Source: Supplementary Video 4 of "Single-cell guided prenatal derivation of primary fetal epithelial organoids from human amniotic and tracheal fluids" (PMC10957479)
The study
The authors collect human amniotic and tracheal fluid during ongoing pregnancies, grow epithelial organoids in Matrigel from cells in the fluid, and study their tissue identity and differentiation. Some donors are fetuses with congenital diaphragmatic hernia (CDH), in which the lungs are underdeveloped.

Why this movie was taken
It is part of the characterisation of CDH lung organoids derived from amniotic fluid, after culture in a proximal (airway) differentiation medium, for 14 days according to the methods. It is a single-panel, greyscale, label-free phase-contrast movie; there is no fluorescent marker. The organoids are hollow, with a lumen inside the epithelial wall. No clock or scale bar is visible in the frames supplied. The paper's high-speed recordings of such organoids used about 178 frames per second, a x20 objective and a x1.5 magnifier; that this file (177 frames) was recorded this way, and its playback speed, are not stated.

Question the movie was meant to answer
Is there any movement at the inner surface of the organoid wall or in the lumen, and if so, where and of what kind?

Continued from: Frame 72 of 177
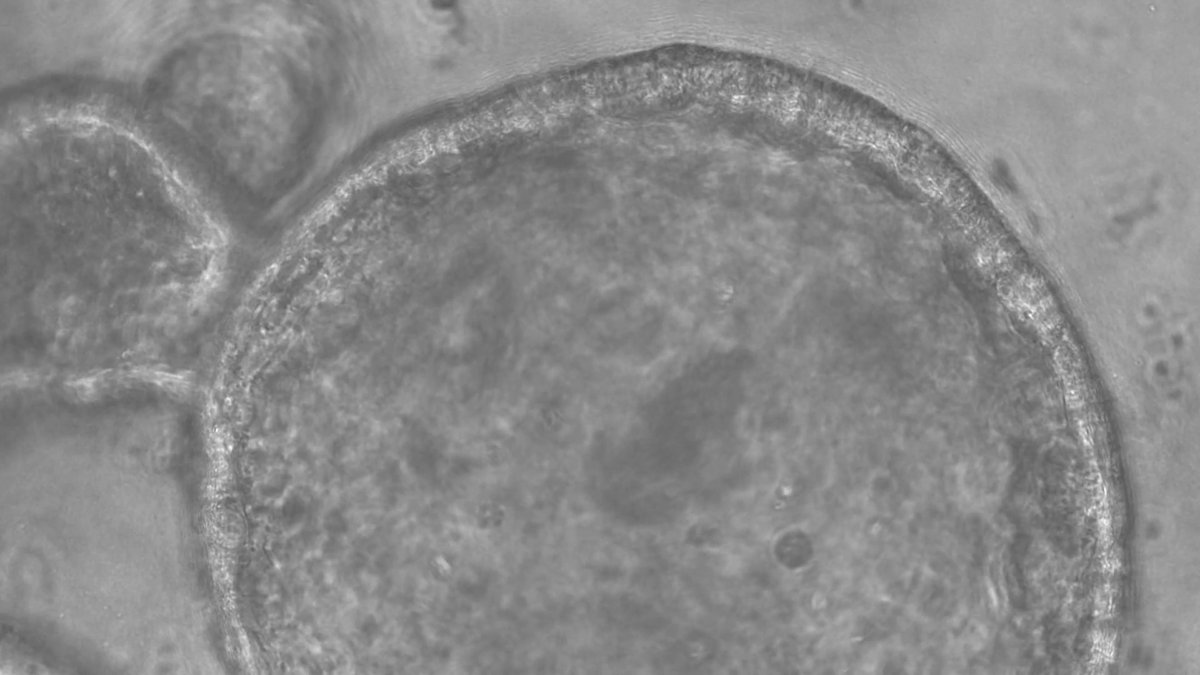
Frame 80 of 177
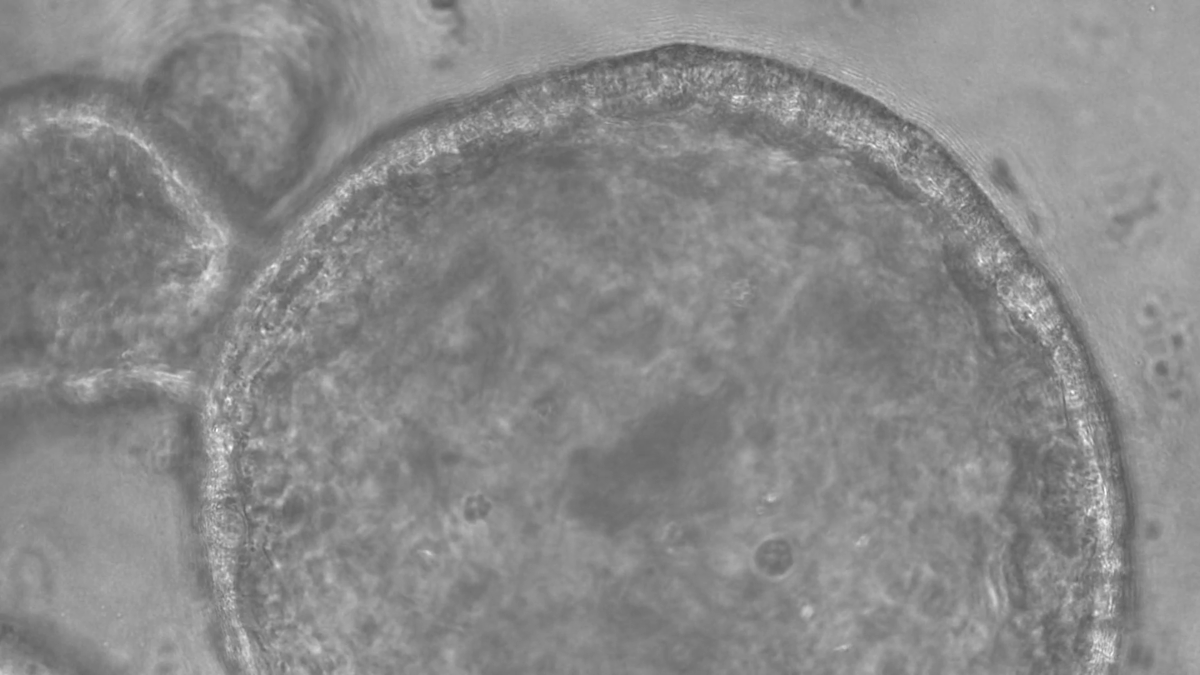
The luminal fluid keeps circulating clockwise, and the mass continues to turn with it. Its upper tip descends while its lower end advances toward the opposite wall, leaving its long axis flatter. The inner part of the lower lobe thins to a strand and then fades, while the main body keeps a sharp edge. Shear may be folding this strand against the rest of a soft, probably mucus-like aggregate, or it may be tilting out of focus; no fragment is seen to break free.

The bodies trace successive parts of the loop. The large rounded body moves inward and slightly down, and the ring-like body farther along sharpens while moving toward the opposite wall and upward. Above the centre, the bright patch travels the opposite way and resolves into a granular, roughly rounded cluster, probably by turning into better focus. Granular content in both bodies makes shed cells more plausible.

The inner border of the wall goes on flickering rhythmically while its outline stays still, so sustained transport and a likely ciliary motor are seen side by side.

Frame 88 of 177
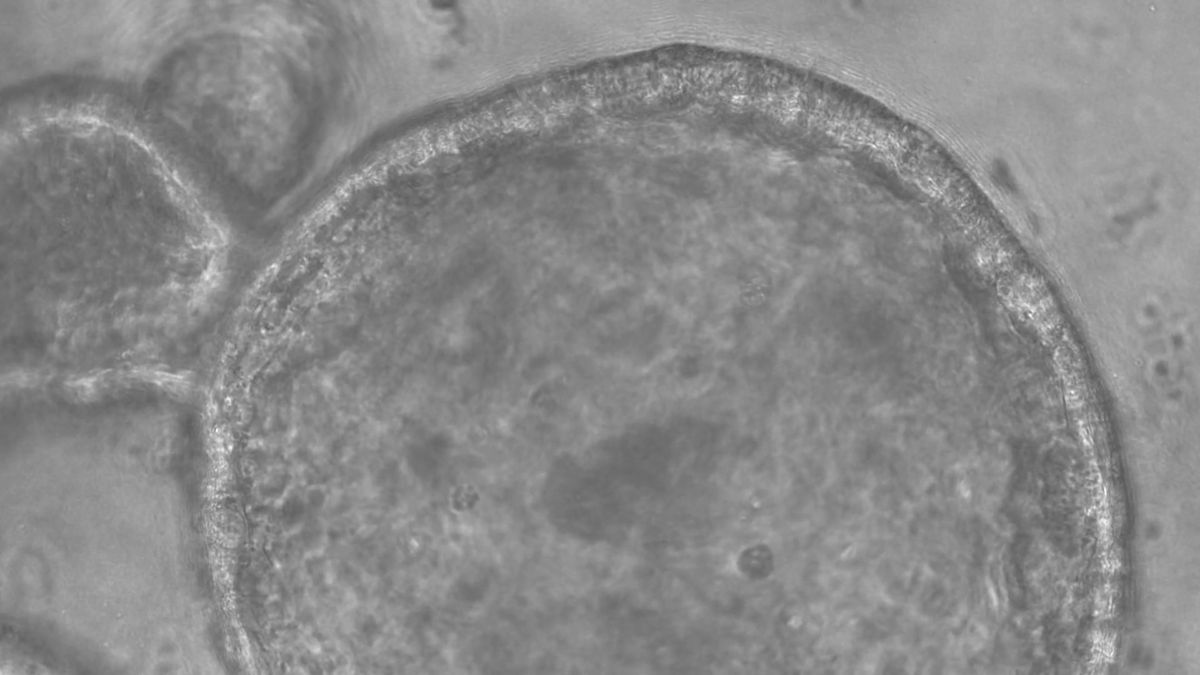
The luminal fluid keeps circulating clockwise, and the mass goes on turning as it drifts toward the opposite wall. Its upper tip drops further than its leading end, so the long axis lies flatter, while its underside fills out with faint, streaked material. That broadening suggests the aggregate is rolling or tilting to show another face, which favours tilt over loss for the strand that faded earlier. The streaks would suit sheared mucus, though composition is untested.

A small body sharpening just above the mass creeps toward the opposite wall, while the granular cluster above it moves the other way. If they lie at similar depths, the vortex centre sits between them. Around it, the small body on the ascending side rises, the ring-like body moves outward and upward as it blurs, and the large rounded body still moves inward.

The soft patch inside the dome swings back against the flow, so it probably is tethered and elastic rather than suspended. Beside it the inner border keeps flickering rhythmically, as beating cilia would make it, while the wall holds its place.

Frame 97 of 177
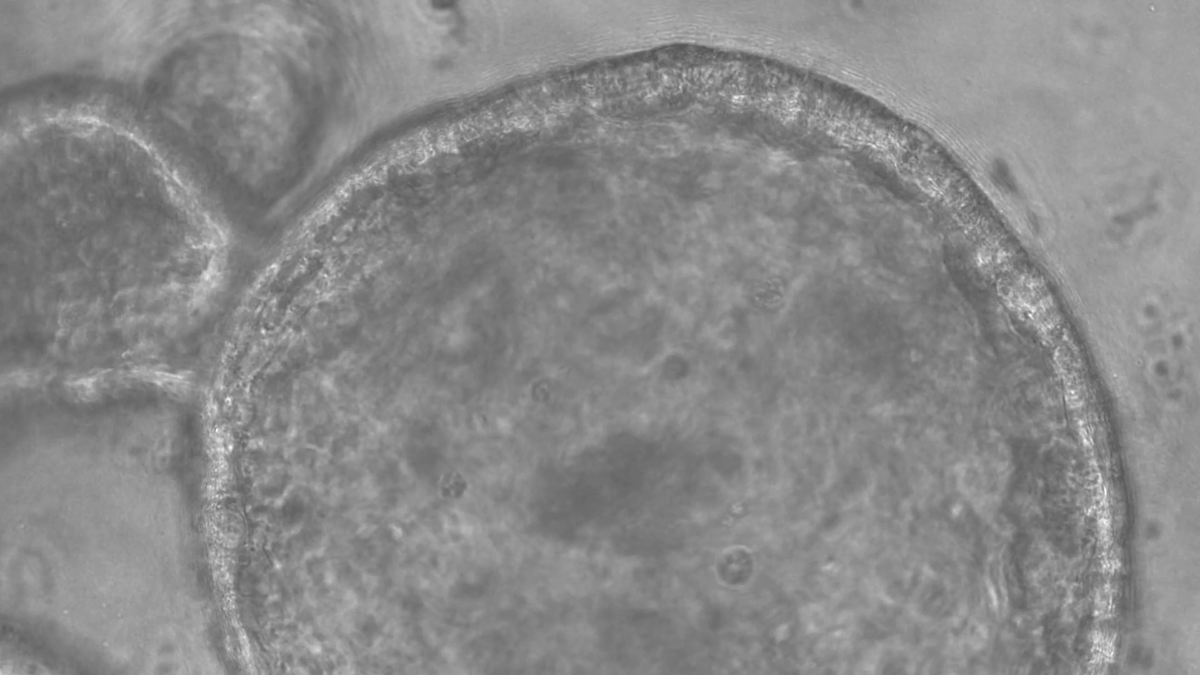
The luminal fluid keeps circulating clockwise, and it does not rotate as one solid body. The small body above the mass and the granular cluster farther above move about equally far in opposite directions, so the centre of rotation probably lies roughly midway between them. Yet the large rounded body, several times farther from that centre, covers only about half as much distance again. Speed therefore rises outward, but less than in proportion to distance; the core may turn faster in angle, or these bodies may lie at different depths.

The mass advances toward the opposite wall as its trailing end drops and forms a blunt knob. Its underside broadens further but stays attached, which fits a soft, probably mucus-like aggregate tilting and deforming in shear. On the ascending side, the ring-like body moves up and outward, while the slower small body there sharpens into a ring.

The inner border of the wall flickers rhythmically beside this flow while its outline stays still, so cilia remain the likely driver.

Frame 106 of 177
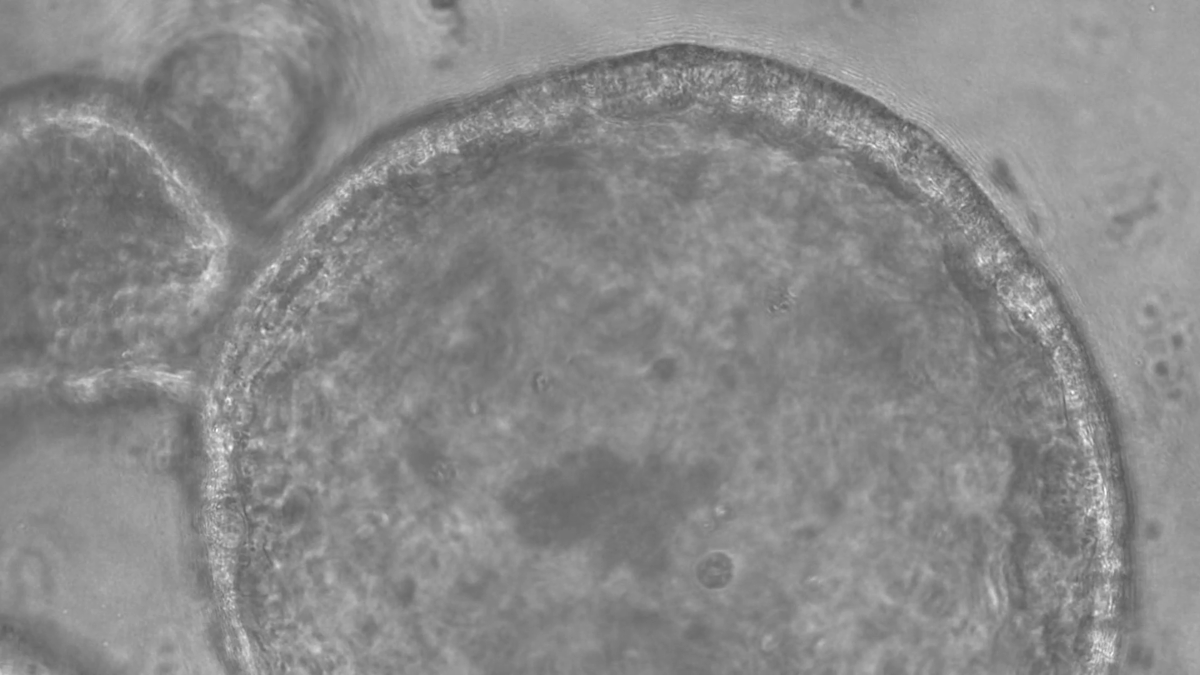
The luminal fluid keeps circulating clockwise, and the granular cluster above the vortex centre now starts down the descending side. It is the refractile body that rose beside the centre at the start, so one particle has now gone up, over the top and begun to descend. It also tightens into a few sharp specks, probably by tumbling or changing focus. Opposite it, the small ascending body rises almost straight up and the ring-like body moves up and outward as it blurs, so both turns of the loop are visible.

The mass advances toward the opposite wall while its trailing knob sinks. Its leading end becomes blunter and its underside extends as a darker, well-attached lobe, giving a more compact, roughly triangular outline. A soft, probably mucus-like aggregate rolling in shear would do this, although some of the lobe may simply be coming into focus.

The inner border flickers rhythmically around the visible arc while the wall stays in place, as a ciliated surface would.

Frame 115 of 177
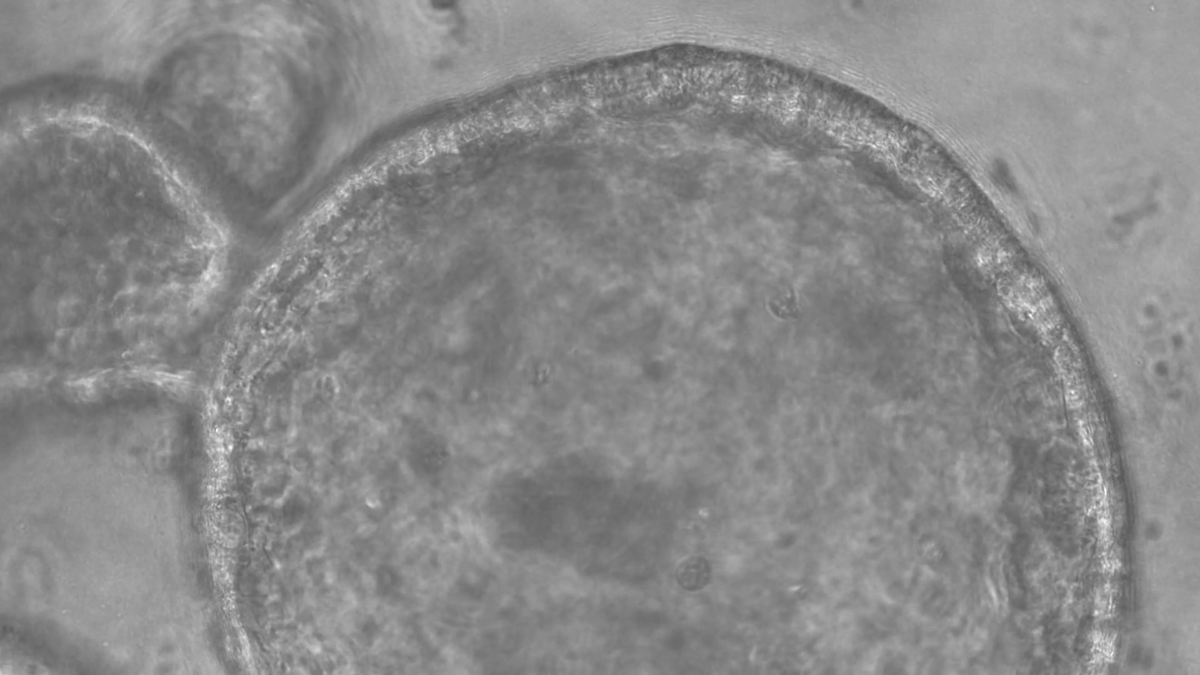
The luminal fluid keeps circulating clockwise. The granular cluster on the descending side now moves almost straight down, with hardly any crosswise drift left, while on the opposite side a small refractile body, the one that began beneath the centre, rises almost vertically. Between them, the small body above the mass creeps toward the opposite wall, and the large rounded body below covers about twice its distance. That contrast again suggests faster transport away from the vortex core, if their depths are similar.

The descending cluster gains a partly rounded outline around its specks, so it may be one granular body, perhaps a shed cell, rather than loose particles. The mass advances and becomes more compact: its trailing knob pales as its underside fills out, probably because a soft aggregate is rolling or folding, though defocus could contribute. No fragment separates. Near the ascending side, another small ring-like body comes into focus, consistent with flow through depth.

The wall holds still as a structure, but its inner border keeps flickering rhythmically, so cilia remain the likely driver.

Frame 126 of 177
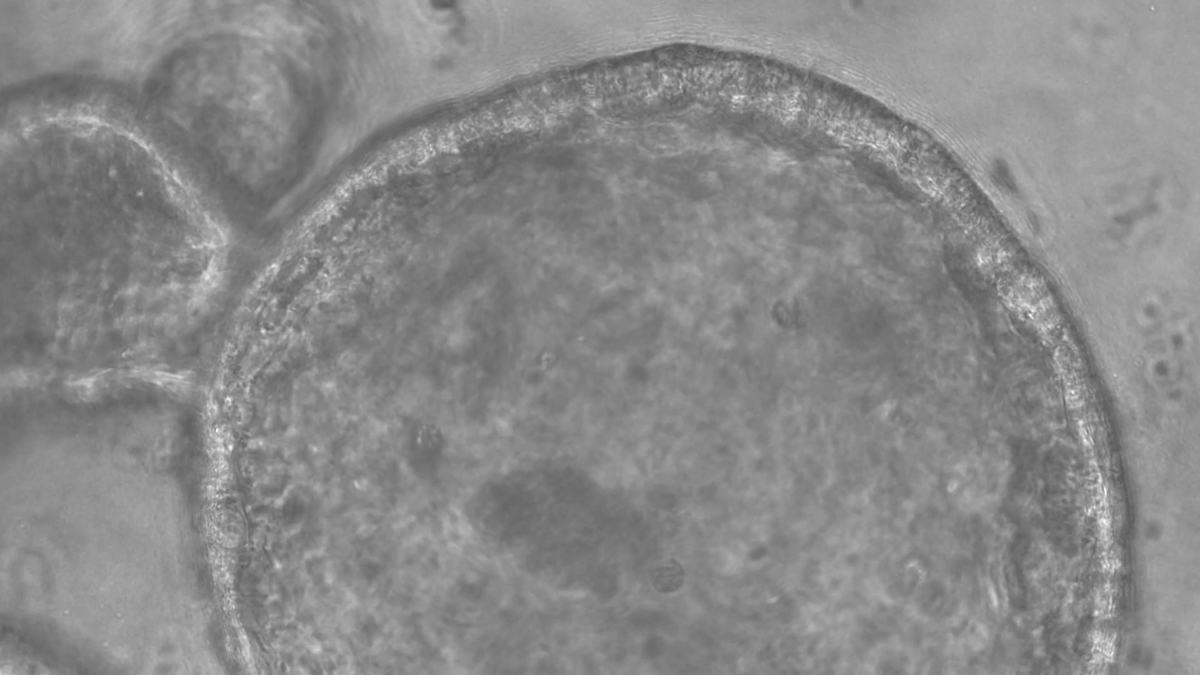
The luminal fluid keeps circulating clockwise, and the mass turns with it far enough to reverse its slant. Its trailing end now lies lower than its leading end, which has reached the ascending side of the loop and started to lift. The mass also becomes shorter and better outlined as its trailing knob fades to a faint patch beside it. This fits a soft, probably mucus-like aggregate rolling in shear, with the knob tilting out of focus, although detachment cannot be excluded.

On the ascending side, the ring-like body sharpens into a speckled, rounded unit as it climbs across a dark patch that has not moved since the start, probably out-of-focus epithelium. Two refractile bodies rise farther, and one of them now veers back across the lumen, as expected where the loop turns over the top. On the descending side, the granular cluster still moves down, while the large rounded body is swept beneath the centre. Their different speeds again point to non-rigid, probably three-dimensional flow.

The inner border of the still wall keeps up its rhythmic flicker, so cilia remain the likely driver.

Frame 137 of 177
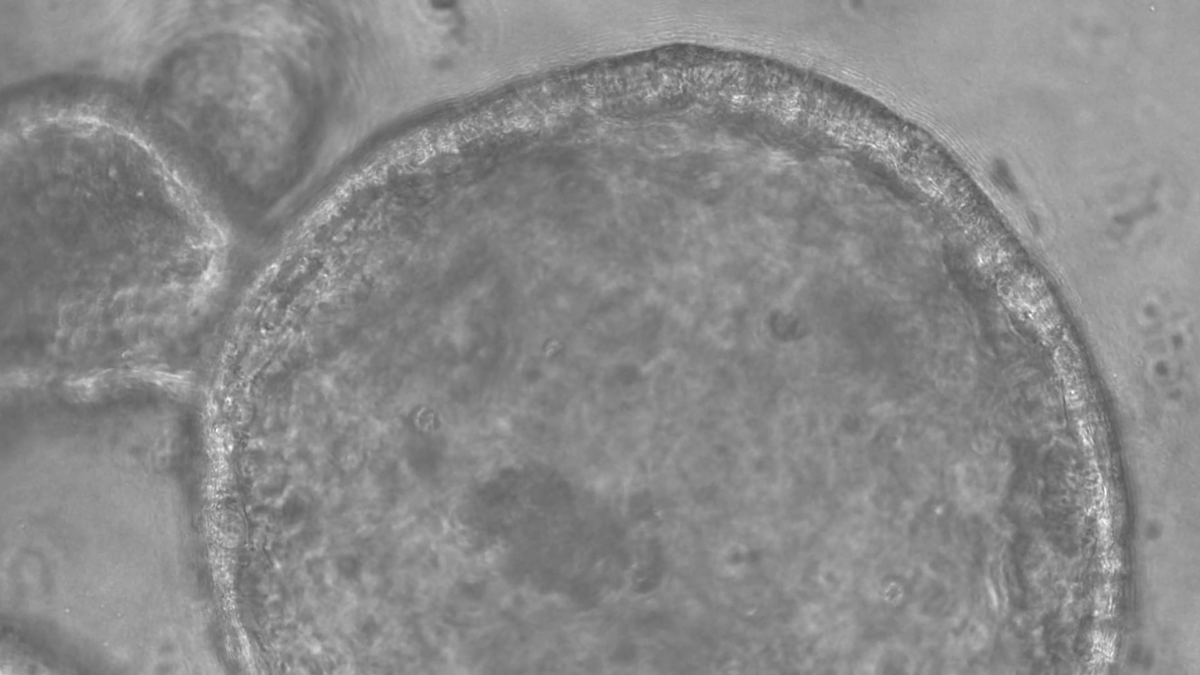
The luminal fluid keeps circulating clockwise, and differences in transport speed now pull the suspended bodies apart or push them together. On the ascending side, the ring-like body rises off the stationary dark patch it had been crossing, which fits luminal material passing over or under fixed epithelium. On the lower side, the large rounded body closes on the mass and partly merges with its trailing edge in projection; contact cannot be established.

The mass's rear advances more than its leading edge, so it shortens, while its interior becomes coarsely granular. A soft, probably mucus-like aggregate compacting or rolling would do this, with focus contributing. The faint patch beside it keeps pace.

Farther along the loop, the refractile body near the top of the ascending side rises and turns back across the lumen, as the granular cluster opposite sinks and blurs. Bodies nearer the far wall descend inward, faster than that cluster. The inner border of the wall flickers rhythmically all around the visible arc while its outline stays put, so the surface nearest the fastest flow is itself moving, most likely through beating cilia.

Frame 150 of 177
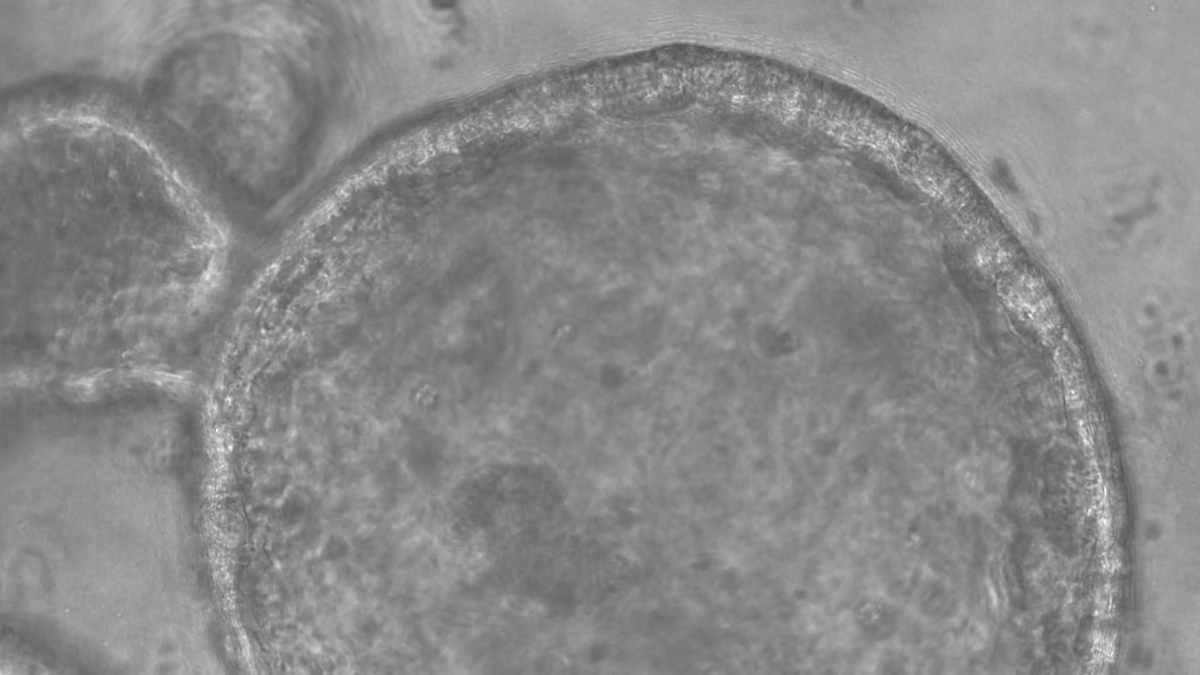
The luminal fluid keeps circulating clockwise, and the mass changes in a way that favours rolling or tilting over the compaction I suggested. Its leading lobe moves toward the ascending side and becomes a well-outlined, rounded cap, while its trailing part pales. A soft, probably mucus-like aggregate turning partly out of focus would do this; no fragment is seen to leave. The large rounded body stays beside that trailing part and blurs with it, so contact is still unproven.

Transport again depends on position: the small dark body above the mass creeps toward the opposite wall, while bodies beneath the centre cover roughly twice that distance, and tiny particles just inside the dome cross several times faster still. The ring-like body rises well clear of the stationary dark patch of epithelium. The refractile body continues over the top of the loop, and the granular cluster opposite sinks and moves slightly inward.

All this drift is one-way. The fastest flow runs beside the inner border, which keeps flickering rhythmically on an otherwise still wall, as beating cilia would make it.

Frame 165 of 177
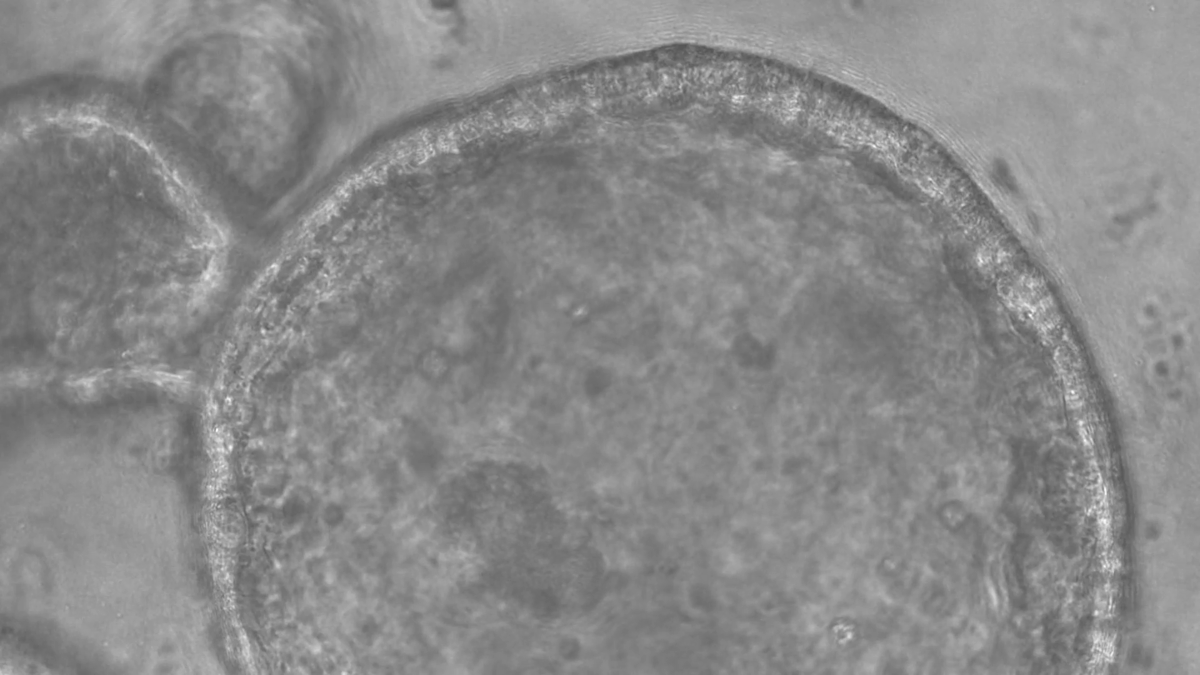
The luminal fluid keeps circulating clockwise, and the granular cluster is now rounding the lower bend of the loop. It moves more inward than downward, while the refractile body opposite rises and crosses the other way. The ring-like body climbs in between, drifting slightly inward, and the small body above the mass still creeps toward the opposite wall at about two-thirds of the cluster's pace. A body near the far wall travels inward and down as it sharpens into a refractile particle, again suggesting movement through depth.

The mass advances toward the ascending side as two joined lobes. Its trailing lobe regains a rounded outline while the leading cap becomes paler and more granular, so the earlier trailing paling was probably tilt or defocus, not loss from a soft, perhaps mucus-like aggregate.

The inner border of the wall keeps its rhythmic flicker while the wall itself holds still, so beating cilia remain the probable driver, although single strokes are not resolved.

